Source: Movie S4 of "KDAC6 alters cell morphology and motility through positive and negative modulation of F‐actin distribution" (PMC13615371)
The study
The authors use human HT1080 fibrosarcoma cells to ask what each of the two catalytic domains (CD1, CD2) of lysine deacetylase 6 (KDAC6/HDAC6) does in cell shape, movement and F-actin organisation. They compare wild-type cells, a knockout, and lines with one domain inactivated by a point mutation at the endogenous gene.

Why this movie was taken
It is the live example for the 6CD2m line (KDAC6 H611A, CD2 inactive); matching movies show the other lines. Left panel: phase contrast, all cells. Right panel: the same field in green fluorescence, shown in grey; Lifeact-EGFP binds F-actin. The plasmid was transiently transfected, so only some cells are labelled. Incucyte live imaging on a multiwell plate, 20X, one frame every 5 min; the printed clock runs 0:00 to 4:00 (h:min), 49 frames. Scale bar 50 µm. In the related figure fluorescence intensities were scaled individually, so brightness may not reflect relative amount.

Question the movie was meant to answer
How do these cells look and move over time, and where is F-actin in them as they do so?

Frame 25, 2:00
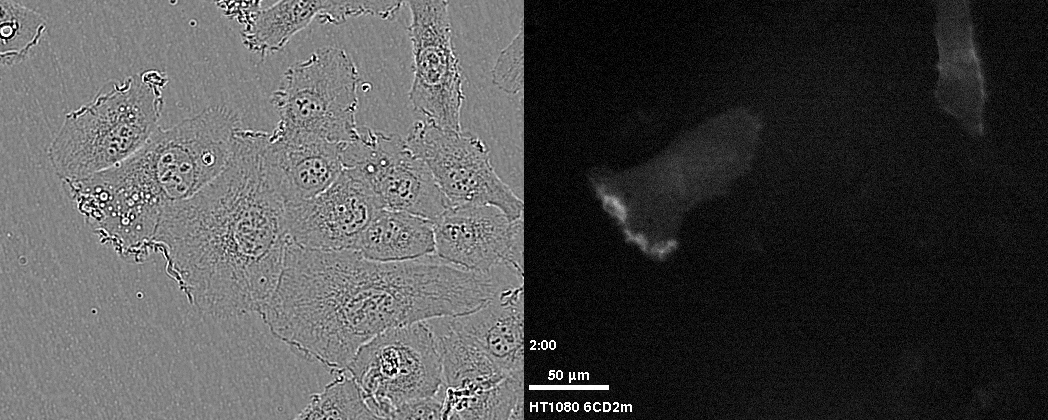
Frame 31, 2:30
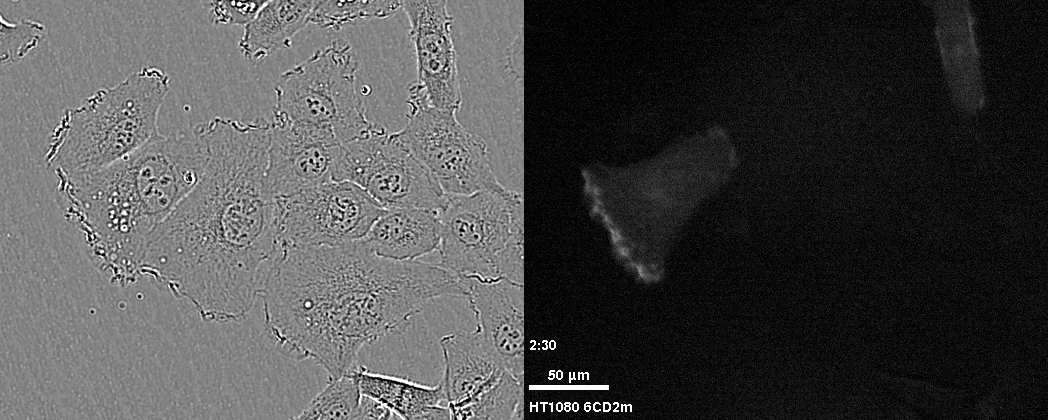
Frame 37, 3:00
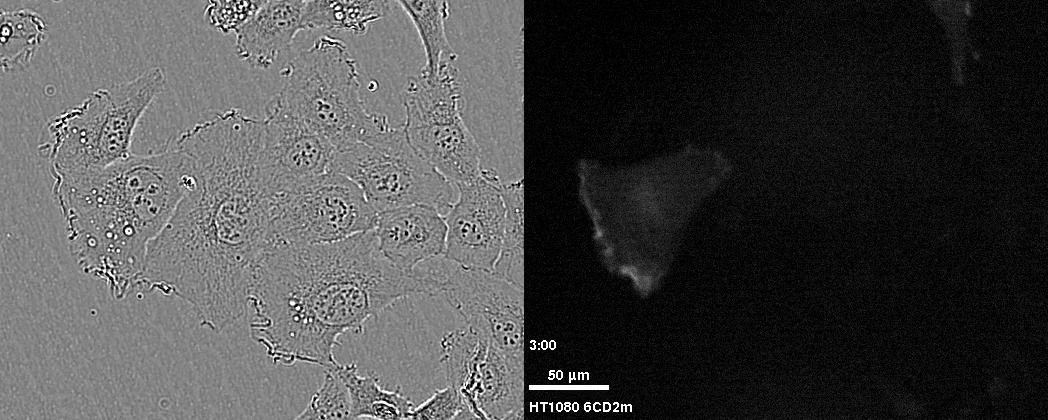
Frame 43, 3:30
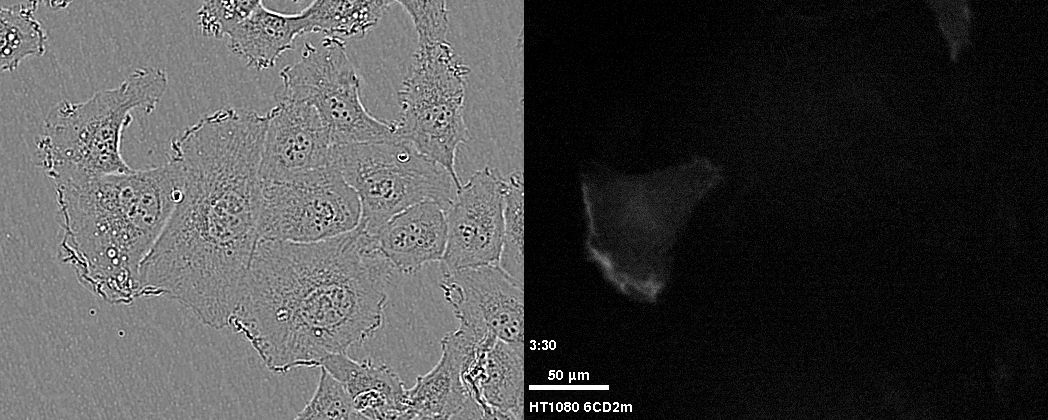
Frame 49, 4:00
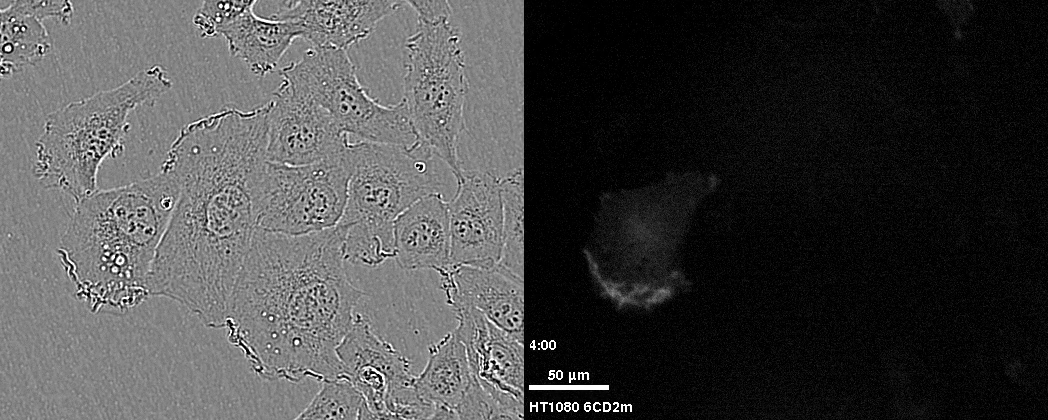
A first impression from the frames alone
Ring- and lens-shaped F-actin loops recur at the front and may be macropinocytic cups. Seen: F-actin closes into a loop at the front near 2:00, a bright ring roughly 10 µm across at 2:10, parallel double lines at 2:50 and larger lens-shaped loops at 3:05 and 3:25. Vesicles lie just behind this edge. The inner vesicles carry no obvious lasting F-actin coat. Known: macropinocytic cups are rimmed by F-actin that is lost after closure. Inference: the loops could be cup rims, and the double line could be the two lips of an elongated cup, not only folded ruffles.

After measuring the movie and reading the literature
Actin loops at cell front, probably folded ruffles
At the front of one migrating cancer cell, actin sometimes makes small ring or lens shapes near phase-bright vesicles, but at one frame every five minutes we could not show that any of 14 loops made a vesicle, and they look most like ordinary folding membrane ruffles.

What this movie cannot do should come first. To call an actin loop a macropinocytic cup one must see fluid trapped inside it, with a dye and frames every few seconds. Neither exists here. The one test available, whether a new vesicle follows a loop, gave no support.

A strongly ruffling cell can trap medium: a sheet of membrane curls over, meets itself or a neighbour, and seals. From above, the curl is a ring or a pair of lines. The first reader saw such shapes in one KDAC6 CD2-inactive HT1080 cell.

The shapes are there, with limits. They lie on the wavy phase folds of the leading edge. At five of five named times two bright lips lie 5 to 8 um apart with a gap 36 to 50% dimmer. The same contrast-seeking search on three control places gives 26 to 33%, and the long double line at 2:10 gives only 17%. Fully enclosed holes number ten in frames 25 to 45 against about three expected from noise, and only two of the five named times contain one.

Do loops leave vesicles? By eye, and unblinded, a clear new vesicle lay within 6 um of none of 14 loops in the next frame and of two within two frames; four could not be read. Automatic detection found no excess of new vesicles one or two frames after loops. Total vesicles near hand-listed loops did rise two frames later (87 against 69), but not near automatically found loops (77 against 79), and the clearest excess of new vesicles came two frames before loops. One reading is that loops and vesicles share an active stretch of edge; that is inference. The detector is imperfect, and in COS-7 cells actin stays on a forming macropinosome for only about a minute and a half. This is lack of support, not refutation.

One side observation is firmer. Interior vesicles in this cell exclude the diffuse Lifeact signal (0.78 of surroundings) and none of 92 detections has an actin rim. That fits uncoated fluid vacuoles, macropinosomes among them, and it means a vacuole under a bright ruffle could mimic a ring.

Similar fronts appear by eye in the other three lines; rates were not measured, so a CD2 effect is neither shown nor excluded. The passages of the paper read and its supplement do not discuss vesicles; Fig. 3 could not be opened. The nearest work already describes irregular, curved and circular ruffles, some closing and most dissolving, in fibroblasts.

I judge these mainly folded ruffles, about 0.7, some of which may close. What remains new is only one more cell showing a known behaviour.

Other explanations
1. Most loops are macropinocytic cup rims that close into the vesicles: about 0.15. That at least one of 14 does: about 0.5. For: 2 of 14 by eye within two frames; an irregular vesicle about 10 um from the f40 knot at f41, outside the 6 um circle; total vesicle count within 10 um of hand-listed loops raised two frames later (87 against 69.2 expected, p 0.019) and nearly so at one (76 against 65.7, p 0.052). Against: the automatic loop set does not repeat the two-frame rise (77 against 79.0); new vesicles within 6 um were 3 against 5.7 (one frame) and 2 against 2.9 (two) for hand-listed loops, 3 against 6.7 and 3 against 3.7 for automatic loops; and the clearest excess came two frames BEFORE loops (10 against 4.0, p 0.017). Totals were also raised before automatic loops (87 against 73.4, p 0.037) (all). Many comparisons, no correction. Hand and automatic sets overlap only in part.
2. A vesicle lying under a bright ruffle makes a dark hole by exclusion: about 0.1 as main cause. Interior vesicles do make such holes; untested at the edge, where widefield cannot separate heights.
3. Noise or compression explains the set: under 0.05, by the noise null, although about 3 of 10 holes in the window would be expected from it.
These overlap: one loop may be a folded ruffle and also close.

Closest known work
Nearest: PMC4689489 (opened): phase-contrast time-lapse every 10 s of PDGF-stimulated fibroblasts. Irregular ruffle, C-shaped ruffle, circular ruffle or cup, closure; phase-bright vesicles leave ruffles, and most ruffles dissolve. Same forms; differs in cell, stimulus, DGK-zeta question and 30-fold faster sampling. Left as new: only that such forms are seen in one KDAC6 CD2-inactive HT1080 cell.
PMC8355319 (opened): lattice light-sheet of macrophages; most macropinosomes form by collisions of adjacent ruffles, and under PI3K inhibition ruffles that look closed fall back. A closed-looking loop is not proof of uptake.
PMC8236918 (opened): Lifeact-RFP at forming macropinosomes in COS-7; actin lasts about a minute and a half, so 5-min frames would miss most events. Different cells and question.
PMC11507850 (opened): review of linear, circular and tent-pole ruffles.
PMC9012786 (opened): no match for the words searched.
Searches on HDAC6 or HT1080 with macropinocytosis listed no direct match in titles and openings; this does not prove absence.

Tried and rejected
First hole detector was dominated by out-of-focus frame 1 and noise (334 real against 632 null) and dropped; at a 5% threshold the count was only twice the null (35 against 16.25). Radial loop scores failed on visible loops (centre brighter than rim at f27) and were not used. Two vesicle detectors missed vesicles plain to the eye, such as the f35 pair; their nulls do not count. The LoG detector finds visible vesicles but also picks nucleus and ruffle texture and has almost no large class (r>=4 test empty), so its negative is weak. With r>=3 it found 0 new vesicles near hand-listed loops at +1 and +2 within 6 um, and 3 against 1.2 (p 0.103) at +2 for automatic loops. Loop-to-birth correlations were 0.30, 0.32, 0.04, -0.15, 0.27 at lags -2 to +2: no clear forward signal. The by-eye count was unblinded and had no control sites. A check returned nothing.

